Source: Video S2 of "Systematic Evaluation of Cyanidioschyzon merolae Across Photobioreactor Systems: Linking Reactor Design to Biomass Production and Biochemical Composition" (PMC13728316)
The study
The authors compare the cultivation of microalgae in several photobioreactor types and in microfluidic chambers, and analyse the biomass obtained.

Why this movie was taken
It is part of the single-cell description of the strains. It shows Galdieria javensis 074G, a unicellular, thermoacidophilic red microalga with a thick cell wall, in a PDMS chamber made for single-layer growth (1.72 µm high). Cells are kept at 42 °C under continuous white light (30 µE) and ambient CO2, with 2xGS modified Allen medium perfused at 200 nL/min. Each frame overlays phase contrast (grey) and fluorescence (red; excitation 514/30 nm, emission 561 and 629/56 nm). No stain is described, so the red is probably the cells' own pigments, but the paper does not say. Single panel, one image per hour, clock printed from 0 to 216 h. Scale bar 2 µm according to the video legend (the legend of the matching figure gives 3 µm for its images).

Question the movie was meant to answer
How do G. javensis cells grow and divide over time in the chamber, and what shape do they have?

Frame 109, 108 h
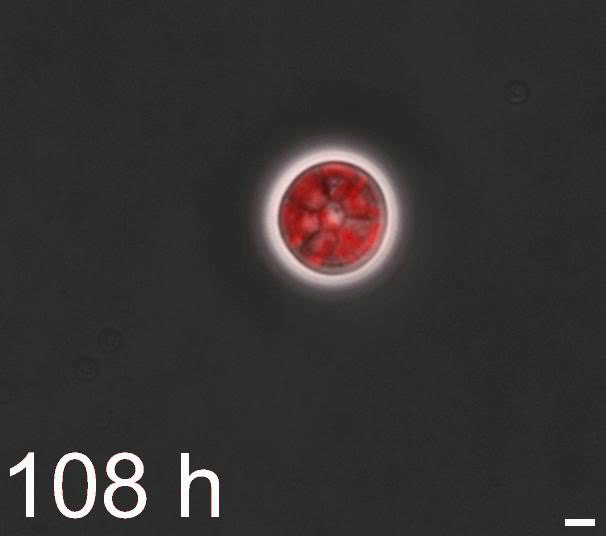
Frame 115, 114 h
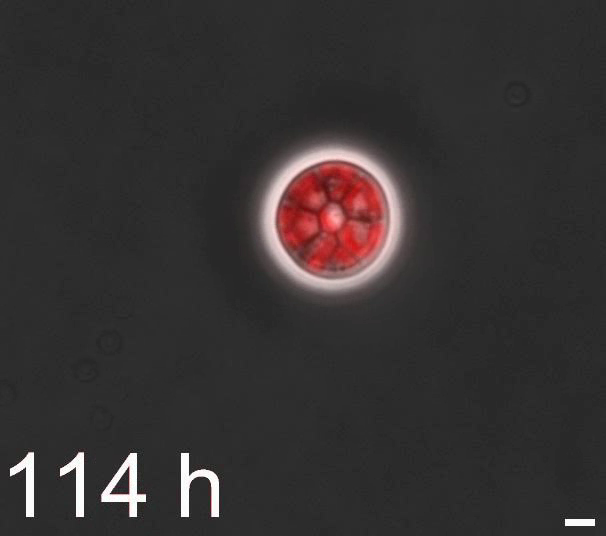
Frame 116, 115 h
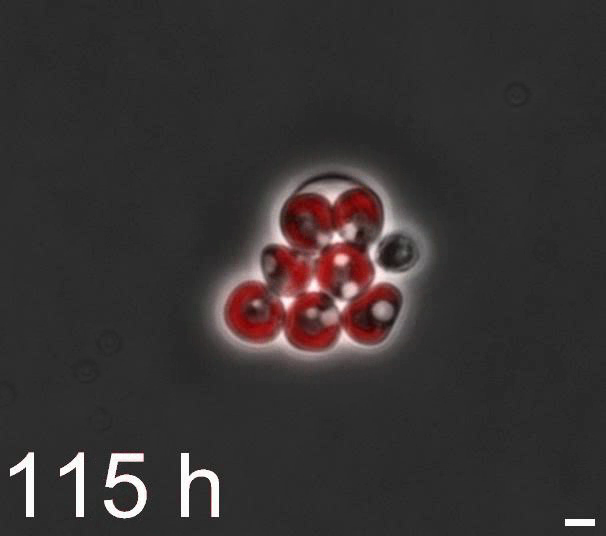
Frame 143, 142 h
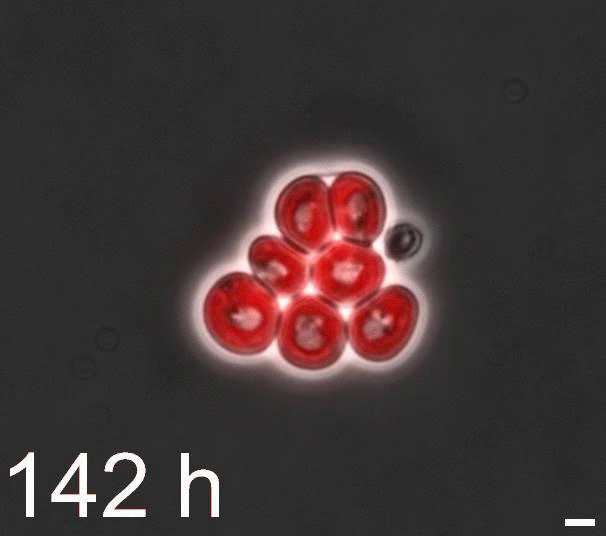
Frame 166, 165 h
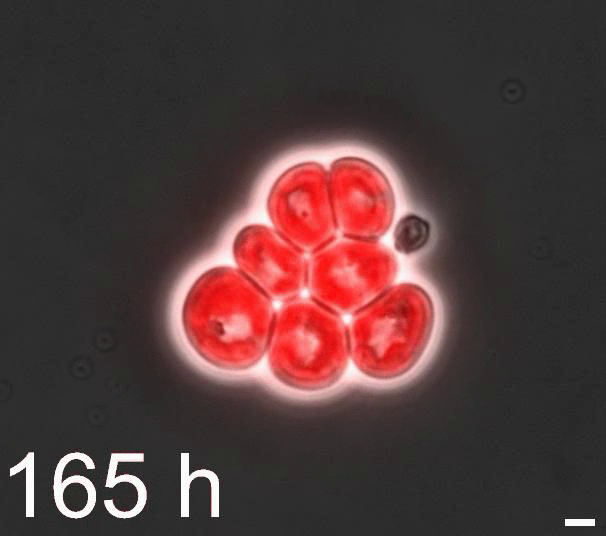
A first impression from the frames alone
Pigment-free bodies may be interior compartments that missed a wall-hugging plastid. Seen: before cleavage the founder's pigment lies mainly around the periphery; at 108-114 h about seven wedges surround one central unit; at 115 h seven bodies carry pigment and one small body does not. The wider second mother releases about 15 clearly pigmented and about ten pigment-poor bodies. Inference: if a peripheral plastid is cut in a flattened mother, rim units receive plastid and enclosed units may not. A nearly single-layered disc of about eight units has roughly one interior unit, and one of about 25 has roughly ten, close to both broods. The bodies could be plastid-less daughters or a residual body like that left by some other multiply dividing cells. If so, confinement in a shallow chamber might itself create defective offspring. Against it, the founder's central unit showed some fluorescence at 114 h, which could come from pigment above or below, and stacked layers would break the flat geometry. The counts are approximate.

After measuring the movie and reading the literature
Inner-daughter explanation for pale bodies is not supported
In two broods of a red alga, 11 of 33 released bodies had little or no visible pigment, but in the one mother that could be tested the central unit looked as pigmented as its neighbours; whether the pale bodies died and lost their pigment or were made with little of it cannot be decided from hourly images.

Galdieria grows inside a wall, divides several times, then bursts the wall. The first reader proposed that daughters cut from the middle of a flattened mother miss a plastid lying along the wall.

The decisive tests are not available: no compartment can be followed to a released body, because both bursts fall between hourly frames, and there is no viability stain or z-stack. What follows concerns two broods of one founder.

Pale bodies are real: 1 of 8 in the first brood and 10 of 25 in the second. They are stable: in the last three hours none of 10 gains pigment and none of 15 pigmented bodies loses it. One pale body may hold some pigment.

The interior explanation fails its main available test. The founder's core is pale at frames 93-94, with a centre-to-annulus ratio of 0.56, but by frame 99, with lobes visible, the ratio is 1.32, and just before release it is 0.91. Glow from neighbours is a poor excuse: in 5 of 5 pigmented daughters, plastid-free holes read well below the plastid around them. Pigment above or below the central unit remains possible in a thicker mother. The released bodies cover 1.7 and 2.6 times their mothers' area, so one flat layer cannot be assumed, though swelling may contribute. The second mother's interior is clipped and cannot be used. One measurement supports the reader: the central unit is the smallest unit and the pale body the smallest body.

My preferred explanation, death with pigment loss near release, is only an inference at about 45%. It was seen in 0 of 11 pale Galdieria bodies. What is seen is one C. merolae cell that brightens at frame 203 and is pale one frame later, so a single interval is long enough to lose visible pigment. Most pale bodies of brood two look bright, several are indented, and the one pale body followed for about 100 h shows no growth. Against death, no pigmented body of either brood is seen to fade, so losses would have to be concentrated at or before hatching, and the first pale body was small and phase-dark from the start.

Uneven plastid partition without a rule of position is the main rival, about 28%. In G. sulphuraria, each mitosis is followed by chloroplast and protoplast fission; Galdieria has one multilobed chloroplast.

The source text I read and the full supplement text do not mention pale daughters. Its figures could not be opened. Minute-scale imaging with a viability stain and z-stacks would decide.

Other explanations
1. Uneven plastid partition regardless of position, about 28%. FOR: two distinct classes present at the first released frame; both classes stable for 3 h; one pale body has some red. AGAINST: in G. sulphuraria each mitosis is followed by chloroplast and protoplast fission (PMC8301940), so 10 of 25 would be a high failure rate; partition itself is not seen.
2. Plastid-less interior daughters in a flattened mother (the finding), about 12%. FOR: counts of 1 of 8 and 10 of 25; smallest unit and smallest body match in brood one. AGAINST: central unit as red as its surroundings, with a control showing pale cores are detectable; pigment not peripheral by frames 98-99; area ratios 1.7 and 2.6 make one layer doubtful. Untested: tracking, chamber height, suspension, and the second mother's interior.
3. Residual body, about 8%. FOR: one small body in brood one. AGAINST: about eight units give eight bodies; ten pale bodies averaging 1,104 px2 against 1,309 for pigmented are too many and too large for one residue.
4. Optical artefact, about 4%. FOR: compressed overlay, clipping, glow. AGAINST: pale and red bodies lie side by side for four frames.
Other, about 3%.

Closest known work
Nearest opened: PMC8301940, G. sulphuraria multiple fission. Same: daughters form inside the mother wall and are released; each mitosis followed by chloroplast and protoplast fission. Differs: four daughters, suspension, no pigment-free daughters in passages read. What remains new: 11 of 33 bodies pale at release in two broods of one chamber, cause unknown.
PMC13353863 (opened): Galdieria has a single multilobed chloroplast and 4 to 32 daughters; in some strains the plastid reversibly loses the photosynthetic apparatus, in the context of heterotrophy. Differs: not within one brood.
PMC5289587 (opened): green alga autospores; the single passage returned reports no division abnormality under 3,5-DCP. Differs: lineage, no missing plastids.
PMC3892884 (not opened, abstract): chlorophyll fluorescence as an indicator of living status. Differs: other algae, no division.
PMC6837420 (not opened, abstract): Euglena readily loses chloroplasts under stress. Differs: organism and process.
PMC12145455 (G. partita trophic transitions): tried, not in the open collection.
Ten searches gave no paper on position-dependent plastid loss in Galdieria broods.

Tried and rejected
- Tracking the central unit to a released body: impossible, the burst falls between two hourly frames.
- Interior pigment of the second mother: not measurable, red about 248-250 from centre to rim.
- Total red across the first burst rose from 1.19 to 1.30 million. This gives no sign of lost pigment, but glow and spreading would hide loss by one unit of eight.
- Red-to-pale change in brood two, drift-matched: 0 of 15; pale-to-red: 0 of 10. Apparent drops in a check came from fixed ellipses.
- Size of the first pale body over time: edge fits inconsistent, so I make no shrinkage claim.
- Display rescaling: background stays 43-45, no sign of it.
- Figures: unavailable.

